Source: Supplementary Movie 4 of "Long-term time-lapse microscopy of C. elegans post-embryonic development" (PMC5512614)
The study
The authors keep single C. elegans larvae, free to move and feed, in small hydrogel chambers filled with bacteria. They use very short exposures to image individual cells inside the animals through larval development, without immobilizing them.

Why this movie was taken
It tests whether the method can follow the two distal tip cells, which are born at the L1 molt and guide the shape of the gonad. One animal carries qIs56[lag-2p::GFP], which labels the distal tip cell bodies; it has no other mutation stated. GFP fluorescence is shown in greyscale. The animal was computationally straightened in each frame and aligned so that the mid-body is at the image centre. The dotted line is the central body axis, with anterior to the left. The animal was imaged about every 20 min; the printed clock gives hours after the L1 ecdysis (shedding of the first larval cuticle) and runs from 0 to 26 h. Scale bar 20 µm.

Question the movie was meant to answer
Where are the distal tip cells along and across the body axis at each time, and how do their positions change during larval development?

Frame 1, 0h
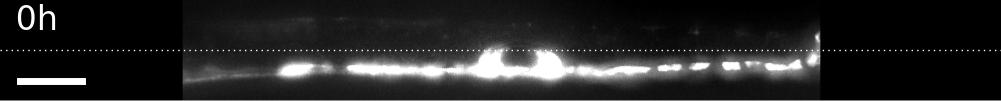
The system is the young hermaphrodite gonad and the two somatic cells that lead its growth. The distal tip cells (DTCs) cap opposite ends of the gonad, and the reporter fits their job: LAG-2 is the Notch ligand they present to GLP-1 on neighbouring germ cells, keeping those cells mitotic. From other work, each DTC travels away from the mid-body along ventral muscle as the germ line behind it proliferates, turns dorsally in L3 when it becomes responsive to ventral UNC-6/netrin as a repellent, then returns along the dorsal side. Two mirror-image U-shaped arms result. The movie asks whether both paths can be followed in one freely feeding animal.

At the L1 molt, the gonad is still a compact primordium. Its two DTCs sit at mid-body, only about 17 µm apart, in the ventral half with their upper edges just reaching the central axis. The dark space between them probably holds unlabelled germ cells and other somatic gonad cells. The beaded ventral line running along the body is most likely ventral cord neurons, where this reporter is also active; its signal merges with the DTC bases, and saturation makes the cells look larger. Neither arm has visibly extended yet.

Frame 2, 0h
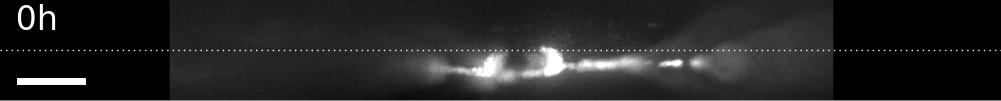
The DTCs have not moved measurably: they still flank the mid-body primordium about 18 µm apart, within measuring error of the previous 17 µm, so the gonad has not begun visible elongation. With less glare, each DTC now resolves as a crescent whose hollow side faces the dark space between them. This supports the idea that they cap the two ends of the primordium, where LAG-2 would contact the germ cells. The posterior DTC reaches the central axis and the anterior one sits slightly more ventral, but a small roll of the freely moving animal could explain that.

The ventral cord signal continues beneath the gonad, separating it from the DTC bodies better than before. Its loss anterior to the gonad and its blurring toward the tail most likely mean those regions lie out of focus. Neurons would not be expected to lose accumulated GFP within about 20 min, so this is not evidence that lag-2 expression fell.

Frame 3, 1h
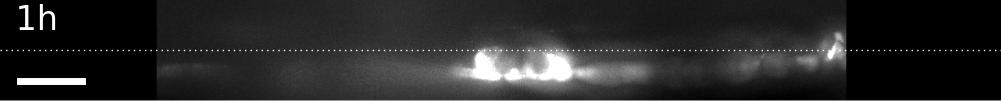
The gonad has, at most, just begun to lengthen. Its DTCs now lie about 20 µm apart, centre to centre, against 18 µm before, a difference that blurred, saturated cell edges could produce on their own. Both DTCs still hug the ventral side of the mid-body, with the unlabelled interior of the primordium between them. They now reach the central axis at nearly equal heights, which supports the earlier idea that their offset came from body roll rather than from a real difference in position.

Small, bright bodies beneath the gonad, between the DTCs, are most likely ventral cord neurons. The cord farther back is blurred, while a bright, obliquely elongated structure has become visible toward the tail, at the posterior end of the straightened stretch. That stretch is only about 200 µm long, too short for a whole larva of this age, so the structure need not lie at the tail tip; it is probably tail neurons or hindgut-associated cells that also express the reporter. They most likely came into the focal plane as the animal moved, because new GFP would rarely build up to this level so quickly; this is not a migrating DTC.

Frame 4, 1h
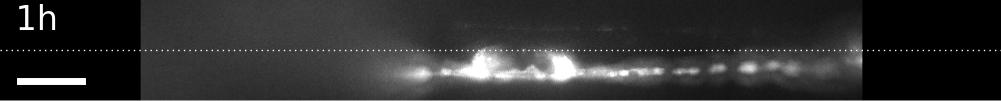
The gonad may be starting to elongate, but only slightly: its two DTCs now sit about 22 µm apart, against 20 µm before. The series 17, 18, 20, 22 µm points consistently outward, as expected if germ cell proliferation and DTC migration are beginning. However, the last step is still close to measurement error, and the straightened body also measures about 5% longer here, which could account for part of it. Both DTCs remain on the ventral side, still curved around the unlabelled interior, and neither has moved dorsally.

The cord behind the gonad now resolves into a row of separate bodies, most likely motor neurons, supporting the view that its earlier blurring was defocus rather than lost expression. Conversely, the bright tail structure has faded to a haze, as expected if those cells left the focal plane. A faint, broken dorsal line above the gonad might be motor neuron processes in the dorsal cord, though autofluorescence is possible.

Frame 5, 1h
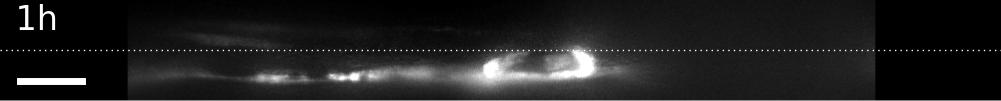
The gonad is now probably elongating: its DTCs lie about 26 µm apart, against 22 µm before, while the straightened body measures only about 3–4% longer. Stretch alone therefore cannot explain the step, and it extends the earlier outward series. Germ cell proliferation behind the leading DTCs is the likely driver, though the germ cells are unlabelled. Both DTCs sit slightly more posterior, but mid-body alignment could shift them together, so I would not credit one DTC with more migration.

The posterior DTC forms a clear crescent reaching the axis, capping the gonad interior. The anterior DTC's bright body lies more ventrally, with a dimmer edge curving dorsally, so tilt or focus could explain the asymmetry. Neither DTC has turned. The bright ventral edge joining them is probably mostly nerve cord, although DTC processes could contribute.

Cord neurons now resolve ahead of the gonad while those behind have vanished, a reversal best explained by focus.

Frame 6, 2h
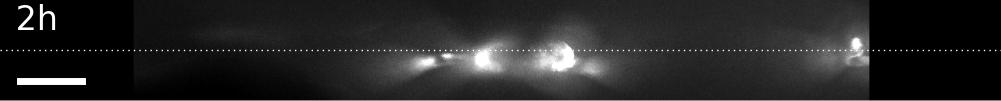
The gonad shows no net elongation over this interval: its DTCs lie about 22 µm apart, back from 26 µm, while the straightened body is only about 2% shorter. A leading DTC would not be expected to retreat while the germ line behind it grows, so body posture, roll or focus probably altered the apparent spacing. The previous step to 26 µm should therefore not be credited as real elongation; at most, the arms are slightly longer than at the L1 molt.

Both DTCs sit closer to the central axis, the anterior one by about 3 µm, but the likely cord neurons just ahead of the gonad lie closer to it too. A shared shift points to roll or alignment, not dorsal turning. The bright ventral edge that joined the DTCs has largely gone, which also fits a cord contribution leaving focus. The tail cells are visible again, supporting the earlier view that focus controls their appearance.

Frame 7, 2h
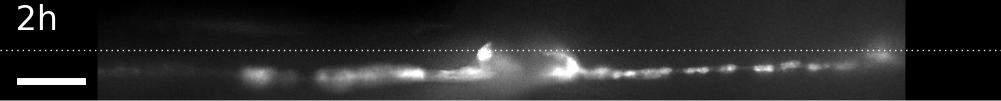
The gonad still shows no elongation I would credit. Its DTCs lie about 24 µm apart, against 22–23 µm before, but the straightened body measures about 10% longer. Larval growth would not be expected to add that much in about 20 min, so posture or straightening probably accounts for most of the change, and the small widening of the DTC spacing is no larger than that stretch.

The ventral cord neurons have come back into focus along much of the body, as a row of separate bodies behind the gonad and blurrier clusters ahead, while the tail cells have faded again. The cord also lies farther from the central axis than before, consistent with roll. The anterior DTC now stands clear of the cord on the axis, whereas the posterior DTC's brightest part meets the cord and a dimmer edge curves up around the gonad interior. This asymmetry is probably viewing angle: a DTC turning dorsally this early would be unexpected, and no sustained movement supports it.

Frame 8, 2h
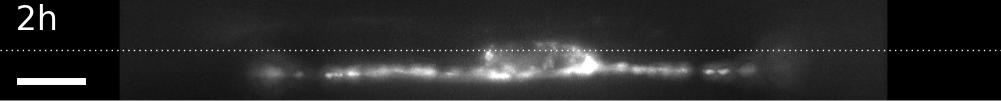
The gonad has probably lengthened. Its posterior DTC and the dim spot I take to be the anterior DTC lie about 28 µm apart, against 24 µm before, although the straightened body is about 5% shorter, so stretch cannot explain the gain. However, the anterior DTC is faint and the spacing reached 26 µm earlier before falling back, so later frames must confirm it.

The gonad's outline is newly visible as a patchy, net-like signal spanning the DTCs and rising slightly above the axis. This corrects my description of its interior as wholly unlabelled: the signal probably comes from other somatic gonad cells expressing or retaining GFP, with dark gaps where germ cells would sit, although fine DTC processes could contribute. Its sudden appearance alongside a sharp ventral cord favours better focus over new expression.

The bright posterior DTC remains ventral, close to the cord. The anterior DTC's dimming most likely reflects depth, and neither cell shows a dorsal turn.

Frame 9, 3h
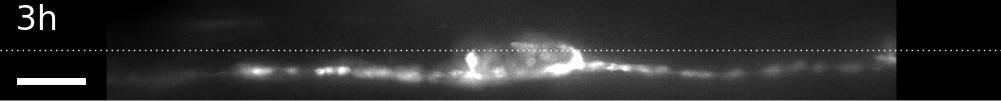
The gonad's modest lengthening now looks real. Its DTCs lie about 29 µm apart, against 28 µm before; that small step is no larger than the roughly 3% increase in straightened body length, but the wider spacing has persisted instead of falling back as it did after 26 µm. Germ cell proliferation and outward DTC migration remain the likely causes.

The anterior DTC is bright again, where the dim spot led me to expect it, which supports that identification and suggests its dimming was mainly focus. Its teardrop body tapers to a bright ventral base, either a cell process or, more likely, overlap with cord neurons. The posterior DTC again shows its crescent, curving from the ventral side toward the axis around the patchy gonad interior.

Both DTCs lie about 4–5 µm more anterior, a shared shift best explained by alignment. The cord now resolves back to the tail. Neither DTC has turned dorsally.

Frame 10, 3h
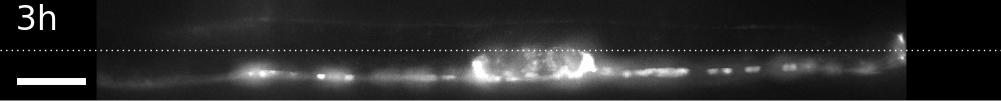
The gonad keeps its gained length and may still be extending slowly. Its DTCs now lie about 31 µm apart, against 29–30 µm before, but the straightened body is also about 2–3% longer, so I would not credit this single step. The persistence of the wider spacing is the stronger evidence for growth since the L1 molt.

The two DTCs now look like near mirror images, each curving around one end of the gonad. The anterior DTC has lost its teardrop outline and shows a broad bright body with a dimmer edge reaching dorsally, so the earlier narrow neck probably reflected viewing angle or cord overlap. Between the DTCs, the somatic signal forms a clearer mesh around dark gaps, consistent with unlabelled germ cells enclosed by somatic gonad.

Both DTCs and the mesh sit slightly more ventral, a shared shift that suggests roll. Neither DTC is turning dorsally. A faint dorsal line has reappeared, making a dorsal nerve cord more plausible.

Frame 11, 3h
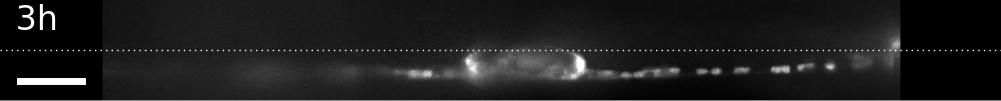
The gonad holds its length over this interval, with no further elongation I would credit. Its DTCs remain about 31 µm apart, while the straightened body is about 1–2% shorter. That is the fourth consecutive frame with a spacing of 28 µm or more, strengthening the case that the arms have lengthened since the L1 molt; growth over 20 min is probably too slow to rise above posture and focus effects. Both DTCs lie about 2 µm more anterior, a shared shift that suggests alignment rather than migration.

The posterior DTC now resolves as a narrower crescent, its upper tip curving over the end of the gonad, as expected of a cap holding LAG-2 against germ cells. Its apparent slimming probably reflects less glare and overlap: the bright ventral edge beneath it has faded to separate spots, favouring a cord or somatic gonad contribution there. The internal mesh has also softened, and the anterior cord has blurred, both consistent with defocus. Neither DTC has turned dorsally.

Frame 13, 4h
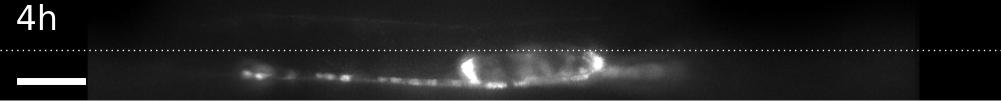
The gonad has now clearly elongated. Its DTCs lie about 36–37 µm apart, against 31 µm, a gain of roughly 17% while the straightened body is only about 4% longer. Most of the widening came in the first half of the interval and then held, so stretch explains only part of it. This is the strongest evidence so far that both arms together are lengthening along the ventral side, probably as dividing germ cells fill the space behind the outward-moving DTCs. Mid-body alignment still prevents me from saying which DTC moved more.

The somatic mesh now shows bright partitions around rounded dark gaps, supporting the idea that it wraps unlabelled germ cells. The anterior DTC sits slightly more ventral than the posterior one, but the cord also dips beneath the anterior gonad, so body tilt is more likely than a posterior dorsal turn. The anterior cord has sharpened while the posterior cord and tail signal are lost, again fitting focus.

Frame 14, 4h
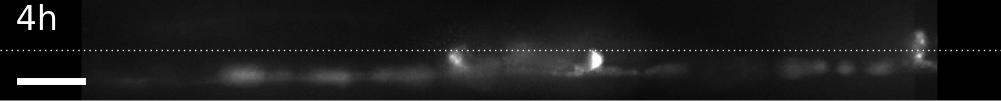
The gonad is probably still elongating. Its DTCs now lie about 40–41 µm apart, against 37 µm before, a gain of roughly 9% while the straightened body is only about 3% longer. The anterior DTC accounts for nearly all of the change relative to mid-body, but alignment and its blurred outline keep me from crediting it with faster migration. Continued germ cell proliferation behind both outward-moving DTCs remains the likely cause.

The anterior DTC also sits about 3 µm closer to the central axis, now level with the posterior DTC. The cord beneath the gonad has risen too, supporting the earlier reading that their offset was body tilt; this is not a dorsal turn.

The anterior DTC has dimmed and the somatic mesh has softened to a haze, while the posterior DTC remains a bright crescent and cord neurons toward the tail, along with the tail cells, have reappeared. Such a regional exchange fits a shift in focus, not lost lag-2 expression.

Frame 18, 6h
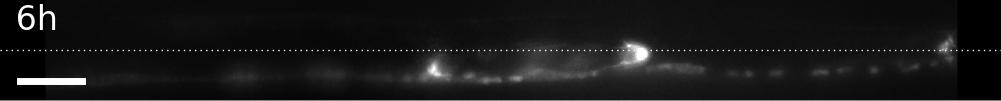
The gonad is now elongating unmistakably and faster than before. Its DTCs lie about 59 µm apart, against 40–41 µm, a gain of roughly 45% while the straightened body is only about 6% longer. The spacing jumped early to about 47 µm, held, then widened again in the last two steps, so 20 min growth can now exceed posture error. Both DTCs are farther from mid-body, the posterior one more so, though alignment could bias that share. DTC migration and proliferation of the unlabelled germ line probably act together.

The posterior DTC now resolves as a deep cap: its bright cell body leads, while dimmer edges trail back over the gonad's dorsal and ventral surfaces. Such a sleeve would present LAG-2 to several neighbouring germ cells.

Neither DTC has clearly turned. The anterior one briefly rose past the axis as nearby cord also rose, then returned ventrally. The posterior one dipped, then reached the axis. These reversals suggest roll or twist.

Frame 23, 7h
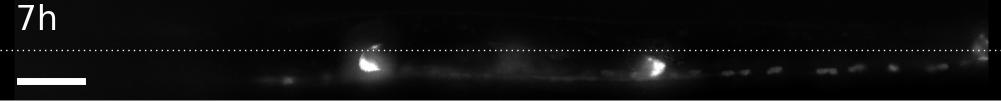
The gonad keeps elongating fast along the ventral side. Its DTCs now lie about 82 µm apart, against 59 µm, a gain of roughly 40% while the straightened body is only about 7% longer. The arms gained steadily through most of the interval, even as the body measured shorter; the large final step coincides with a body about 15% longer, so it is mostly stretch. Sustained DTC migration and germline proliferation remain the likely causes.

Relative to mid-body, the anterior DTC moved far more. However, the diffuse glow near the gonad's centre, probably central somatic gonad and perhaps including the future anchor cell, also shifted anteriorly and now lies nearly midway between the DTCs. This makes alignment a likely contributor and suggests the arms are of similar length.

The anterior DTC has resolved as a mirror-image cap, its bright body leading and a dimmer dorsal edge trailing over the germ line. The posterior DTC repeatedly crossed the axis and returned ventrally, which fits roll; neither DTC has turned.

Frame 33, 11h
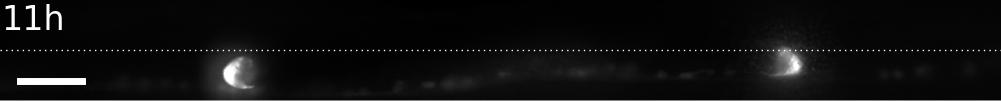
The gonad has nearly doubled in length, with both DTCs still advancing along the ventral side. They now lie about 159 µm apart, against 82 µm. The steps are uneven but always outward, so pauses and surges probably reflect posture. Body growth must contribute, and I can no longer measure it because the tail has left view. Migration is nevertheless supported locally: the posterior DTC has closed from about 50 to 29 µm on what appears to be the same cord neuron cluster. Each DTC has moved about 38–39 µm from mid-body, consistent with matched migration and germline proliferation in the two arms.

Both DTCs now show open caps, with the anterior cell's dimmer edges reaching back around the unlabelled arm tip. This fits sustained LAG-2 contact with the germline stem cells.

The posterior DTC rose to the axis around 8–9 h, then returned ventrally as it advanced, so that was probably roll or twist; neither DTC has turned dorsally.

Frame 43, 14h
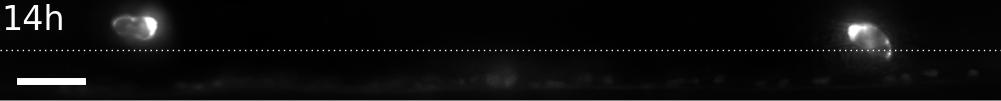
Both DTCs have now made the turn that bends each gonad arm: outward ventral migration ended, they crossed to the dorsal side, and they have begun to face mid-body. Their spacing rose from 159 to about 213 µm by roughly 12 h, though posture and body growth inflate this, then levelled off near 220 µm and fell to about 205 µm as the cells reversed.

The anterior DTC led, moving from about 7 µm ventral of the axis to 7–10 µm dorsal by 13 h, while the posterior DTC crossed within the next frame or so. The cord stays ventral whenever it is visible, so roll cannot explain this. The bright cell bodies also swing from outward to dorsal to inward, with dimmer edges trailing along the arm, so each cap has reoriented with its path.

The timing fits the L3 turn, when, from other work, UNC-5 makes DTCs respond to netrin as a repellent; the receptor is not imaged here. A new ventral mid-body signal emerges from about 13 h. It was no brighter than the cord before, exceeds it about threefold by 14 h, and now resolves into two lobes about 4 µm apart. These are possibly P6.p daughters, since the presumptive primary vulval cell switches on lag-2 when induced [PMC6316802], although the anchor cell could contribute.

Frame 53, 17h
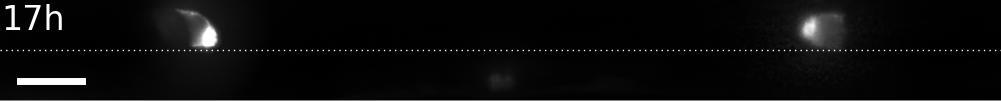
Both DTCs have completed the turn and now lead the gonad arms back toward mid-body along the dorsal side, the return limb of each U. By about 15 h the posterior cap, whose trailing edge still dipped past the axis at 14 h, lies wholly dorsal. DTC spacing first rose from 205 to about 220 µm, probably through posture or body stretch, then fell to about 175 µm by 17 h. Nearly half of that fall came in a single 20 min step near 15 h, too abrupt for migration alone. Over the following 2 h the posterior DTC moved inward at roughly 8 µm/h but the anterior only about 3 µm/h, in uneven steps, so their return speeds may differ.

The bright cell bodies lead and the dimmer edges trail outward over the arm tips. The anterior cap has deepened to about 11 µm, perhaps because germ cell proliferation thickens the tip. Its body sits nearer the axis while its edge stays dorsal, so this is a shift within the cap, or roll, rather than ventral migration.

The ventral mid-body signal remains paired whenever it is sharp, two spots about 4 µm apart along the body. Their persistence supports at least two cells, possibly P6.p daughters, or the anchor cell and a neighbour.

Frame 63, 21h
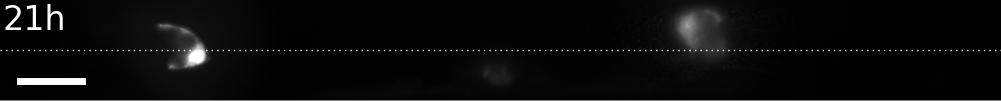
The posterior DTC keeps leading its gonad arm back toward mid-body along the dorsal side, while the anterior DTC makes little measurable progress. DTC spacing falls from about 175 to 143 µm. Measured against the ventral mid-body cells, the posterior DTC closes from about 90 to 55 µm in uneven steps, roughly 9 µm/h overall, whereas the anterior one drifts out to roughly 100 µm, then returns to about 87, near its starting 85. Since this comparison uses a landmark in the body, alignment cannot explain it. Body growth may offset anterior migration, or that arm may be slower; posture could contribute. This strengthens the earlier hint that the two arms return at different speeds.

The posterior DTC resolves at 19–20 h as a cup about 11 µm deep, its rims hugging the unlabelled germ line. Sharpness is exchanged between the DTCs, consistent with the arms lying on opposite sides of the intestine, as known from other work. The anterior body dips ventral of the axis, but its cap still faces inward, so tilt or roll is likelier than another turn.

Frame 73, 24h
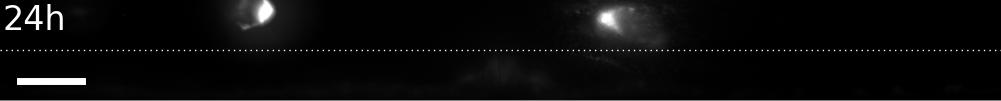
Both DTCs are leading their gonad arms back toward mid-body along the dorsal side. DTC spacing falls from about 142 to 100 µm. Measured from the ventral mid-body signal, the posterior DTC closes from about 55 to 31 µm, but not steadily: it reaches 38 µm at 22 h, lies at 47–48 µm over the next two frames, then drops from about 43 to 33 µm between 23 and 24 h. The anterior DTC closes from about 87 to 66 µm by 23 h, lies out at about 80, then returns to 70. The largest jumps carry both cells in the same body direction at once, posteriorly just after 22 h and anteriorly during 23 h. Such shared shifts against a ventral landmark point to posture moving dorsal tissue, not to DTCs reversing. The net gain of the anterior DTC means its earlier lack of progress was not a permanent arrest.

The anterior body's ventral dip vanished by the next frame, supporting tilt or roll. The two caps still exchange sharpness, fitting different depths, and their bodies lead while dimmer edges trail over the unlabelled germ line.

At mid-body, the compact ventral spot gives way to a faint, tent-like signal with sloping flanks, probably vulval cells invaginating in L4. The spot sat at the tent's peak, which favours the anchor cell for it, though defocus or autofluorescence may contribute.

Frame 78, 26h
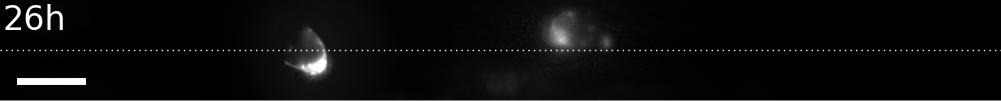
Both DTCs are still leading their gonad arms toward mid-body, and neither has clearly stopped. Their spacing falls from about 99 to 72 µm. After a brief widening it closes steeply to 63 µm, faster than migration alone would explain, so posture probably contributes. Measured from the faint ventral mid-body signal, the anterior DTC closes from about 68 to 54 µm, slowing late. The posterior one comes within about 8 µm, then lies at 17 µm; one outward step cannot show retreat or arrest.

The posterior DTC shows a thin edge trailing about 10 µm along the arm's ventral side in one sharp frame, and in others a small spot roughly 13 µm behind its body that travels with it. Its cap rims already reached 10–11 µm back at 19–20 h and ended in bright tips, so this is more simply the rim of the same cap than a new process. That fits other work, in which larval DTCs stay cap-shaped and extend long processes only from about the L4-to-adult molt [PMC11488634].

The anterior body drops about 15 µm ventrally, crossing the axis within roughly 40 min, while its cap edge stays dorsal. The posterior body and the mid-body signal also sink by about 5 µm, so roll or local twist is likelier than a new turn.

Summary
The two distal tip cells (DTCs) lead the hermaphrodite gonad arms while capping the germ line with LAG-2, the Notch ligand that, from other work, keeps nearby germ cells mitotic. At the L1 molt they flank a compact ventral primordium, about 17 µm apart. The gonad lengthens little until about 3 h (roughly 30 µm), then faster: 59 µm by 6 h and about 160 µm by 11 h, with the DTCs moving outward ventrally. Unlabelled germ cells probably proliferate behind them; in other work this provides the propulsive force and the DTC steers [PMC10723291]. Spacing peaks near 220 µm at about 13–15 h. Around 12–14 h both DTCs cross to the dorsal side, anterior first, and their caps swing to face mid-body. The crossing fits the known L3 response to netrin, and the inward turn is attributed mainly to Wnt cues in other work [PMC11888322]; neither is imaged here. They then lead the return limbs, closing to about 72 µm by 26 h, with neither clearly stopped. Two U-shaped arms result, at this point of unequal reach.

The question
The movie answers this clearly for the path and partly for exact positions. At 0 h both DTCs lie ventrally at mid-body; at 3 h they cap an elongating gonad. By 11 h they lie about 76 µm anterior and 83 µm posterior of mid-body, still ventral. The 12–14 h frames show the dorsal crossing, and the later ones the dorsal return. At 26 h the anterior cell is about 54 µm and the posterior about 18 µm from mid-body. The anterior body then lies ventral of the axis with its cap edge dorsal, probably roll or twist. In the study's unc-6 mutant movie, both DTCs also reverse toward mid-body but stay mostly ventral, which supports a netrin role in the dorsal crossing rather than in the reversal itself. Roll, posture, alignment and body growth blur single steps, especially before 4 h, and one animal cannot show variability.

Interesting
First, the return is unequal. From 17 to 26 h the posterior DTC closed from about 90 to 17 µm on the ventral mid-body signal, the anterior only from 85 to 54 µm, and the anterior was already slower from 15 h. Single steps are distorted by posture, but the net difference is likely real in this animal; the unc-6 animal's two DTCs returned at more similar rates. The cause is uncertain: slower migration or local body growth. Tracking many animals against fixed body-wall landmarks would test it.

Second, the posterior DTC late in the movie showed a thin trailing edge and a spot about 13 µm behind its body that travelled with it. Its cap rims already reached 10–11 µm back at 19–20 h, so this is probably the cap rim, not a new process. A membrane-tagged DTC marker with tagged LAG-2 and a germline Notch-response reporter would show whether it extends the niche.

Third, a ventral mid-body signal appeared around 13 h, resolved into two spots about 4 µm apart by 14 h, became compact around 22 h, then tent-like around 24 h. The early pair may be P6.p daughters and the later spot at the tent's peak the anchor cell, with vulval invagination below; the identities are tentative. Anchor cell and vulval markers, plus anchor cell ablation, would distinguish them.

